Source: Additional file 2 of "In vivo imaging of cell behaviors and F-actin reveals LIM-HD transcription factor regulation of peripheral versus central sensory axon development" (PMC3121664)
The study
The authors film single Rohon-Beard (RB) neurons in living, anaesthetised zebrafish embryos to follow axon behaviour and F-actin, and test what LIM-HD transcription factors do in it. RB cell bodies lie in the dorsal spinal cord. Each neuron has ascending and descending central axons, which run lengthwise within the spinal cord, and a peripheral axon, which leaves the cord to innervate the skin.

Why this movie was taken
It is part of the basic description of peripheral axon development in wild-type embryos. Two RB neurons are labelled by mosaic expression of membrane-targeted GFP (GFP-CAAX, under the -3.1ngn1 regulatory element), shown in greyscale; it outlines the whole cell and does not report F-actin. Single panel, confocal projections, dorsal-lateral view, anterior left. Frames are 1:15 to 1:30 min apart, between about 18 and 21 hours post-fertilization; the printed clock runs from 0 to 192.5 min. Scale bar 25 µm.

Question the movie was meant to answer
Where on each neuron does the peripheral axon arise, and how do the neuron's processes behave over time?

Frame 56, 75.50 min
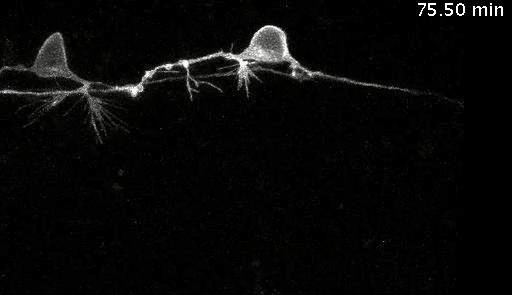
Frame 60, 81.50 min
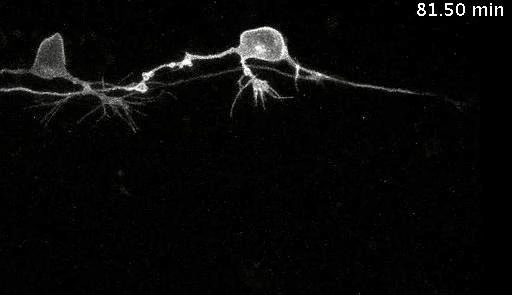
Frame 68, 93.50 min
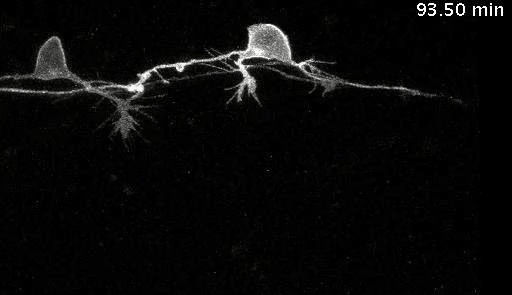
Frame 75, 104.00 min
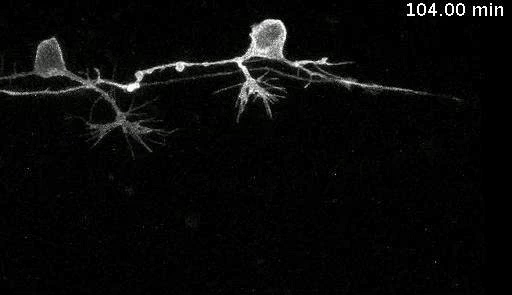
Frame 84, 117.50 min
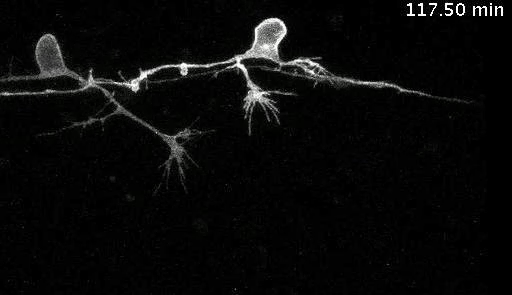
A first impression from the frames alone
An internal membrane cluster sits on the ventral, axon-forming side of the cell body before and while the winning peripheral axon forms. Frames: a bright GFP-CAAX patch inside the posterior cell body is visible low on the anterior side by 66.5 min. It stays in the lower part of the cell at 72.5-83 min, lies close to the new shaft root at 89-107 min, and remains basal afterwards. The third, successful site appears at about 71 min. My notes never mention it. Established: prenylated GFP often labels Golgi and recycling endosomes, and centrosome/Golgi position is linked to neurite choice in several neurons; I recall later Rohon-Beard work linking centrosome position to peripheral axon formation. Inference: the secretory/centrosomal centre faces the third site and may bias it to succeed where two earlier sites farther away failed. It could instead be a membrane fold or thicker basal cytoplasm in projection.

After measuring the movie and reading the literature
Basal membrane patch also present without the axon
A bright patch of membrane dye sits low in the cell body, nearer to the successful outgrowth than to two failed ones, but it was there an hour earlier and a similar patch appears in a cell that never makes this axon, so by itself it is not enough to produce one; whether it favours one site was not tested.

What could not be tested comes first. These files have no organelle marker and no z-stacks, and nothing was displaced or ablated, so neither the identity of the patch nor any causal role can be settled. Only one cell has competing sites.

The observation holds. In the posterior Rohon-Beard neuron a bright internal patch of membrane label lies in the basal cell body, beside the root of the winning axon. Its brightest part is 1.6 to 2.0 times the apical interior, against 1.2 to 1.45 in the apical control. It survives deep erosion at frames 52-80, though early contrast falls to 1.39 with the deepest erosion.

The geometry favours the first reader. The patch is 6-9 µm from the third site, 13-16 µm from the first and 32-34 µm from the second. It is never equally near a failed site.

The timing does not favour selection. The patch was already basal at frame 1 and 8.4 µm from the future third site while the first neurite grew for many minutes at 16.8 µm. Its anterior shift is a tenth of the soma width and reverses. The third-site signal rises at frames 46-47, before lasting compaction at about frame 50, and that compaction date is insecure because the apical control was tight in the same frames.

Other cells give mixed evidence. A clear basal patch occurs in 4 of 5 cells; S1 is weak. In the anterior neuron the patch is offset towards its axon side, but 12-14 µm from the root. In S5 it lies above the root, but compacts only after the axon has extended. In S4, a DN-CLIM cell with no peripheral axon, it brightens from 1.32 to 1.93 and condenses. So in that one cell a compact basal patch was not sufficient. DN-CLIM may block the axon further downstream, and the label differs, so a permissive role stays open.

The likeliest identity is Golgi or recycling endosomes, perhaps near the centrosome; this is inference. It agrees with print: PMC9596160, citing Andersen and Halloran 2012, says Rohon-Beard axon emergence correlates with centrosome movement to the basal region. I could not open the 2012 paper. The source paper suggests that access to the microtubule organizing center may favour sites near the cell body, and its Figure 2B shows the patch without comment. Retinal ganglion cells have the opposite arrangement.

What is new is small: distances from an unidentified patch to three sites in one cell. A generic basal cluster remains the best reading at about 75%. Golgi and centrosome markers filmed across many multi-neurite cells would test the rest.

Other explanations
1. The hub biases the third site. For: nearest to the winner in 1 of 1 multi-site cell (6-9 µm against 13-16 and 32-34); offset to the axon side in the anterior neuron; above the root in S5. Against: it was equally near the future third site for an hour while site 1 grew; the site-3 signal starts at or before compaction; the anterior shift is about 0.1 soma width and reverses; in S1 at frame 88 the patch is, by eye, on the anterior side while the axon leaves posteriorly; S4 has it without an axon. About 12%, untested causally.
2. Thicker basal cytoplasm in projection. For: the basal median is 1.04-1.31 times the apical; early band loses contrast with erosion. Against: a granular focus of 1.8-2.1 remains at f52-80. Contributes; about 8% as sole cause.
3. Fold or process crossing the soma. For: folds occur later (f80 and f98); no z-stack. Against: persistence at f50-98 and similar patches in other cells. About 4%.
4. Noise or display. Against: apical control is lower, position is stable. About 1%.

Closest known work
Nearest opened: PMC9596160 (keyword passages). It states, citing Andersen and Halloran 2012, that Rohon-Beard axon emergence correlates with centrosome movement to the basal region, and that ectopic apical axons in laminin mutants go with apically displaced centrosomes. Same: neuron, basal position, link to axon emergence. Differs: centrosome, not a CAAX patch. The 2012 paper itself was not found and not read.
Left as new: distances of an unidentified membrane patch to one winning and two failed sites in one cell.
PMC3121664 (source, opened in part): microtubule-organizing-centre suggestion, no patch described in passages read.
PMC1636330 (opened in part): in zebrafish retinal ganglion cells the centrosome does not predict the axon site.
PMC3087191 (opened in part): centrosome role disputed; laminin orients emergence.
PMC3728923 (opened in part): review of centrosome position.
PMC5397401 and PMC4721196 (opened in part): Rohon-Beard microtubules and Rab7; passages read do not report the patch.

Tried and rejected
First segmentation included neurites and tracked them; discarded. The second jumped to the lateral outline at f21-40; replaced by a basal/apical comparison with three erosions. Dropped: that the patch moves to site 3 beforehand (small, reversing shift, site signal not later). Dropped after review: that the patch 'does not pick the winner' and that comparison cells 'decide it'; they show only that it is not sufficient in one perturbed cell. Also dropped: 3 of 3 repeats, since S1 is weak (1.18-1.37 against apical 1.11-1.17). S5 does not show compaction timed to its axon: spread is 0.54-0.60 at f31-200 while the axon forms and extends, and only later 0.32, with contrast falling from 1.81 to 1.51 meanwhile.

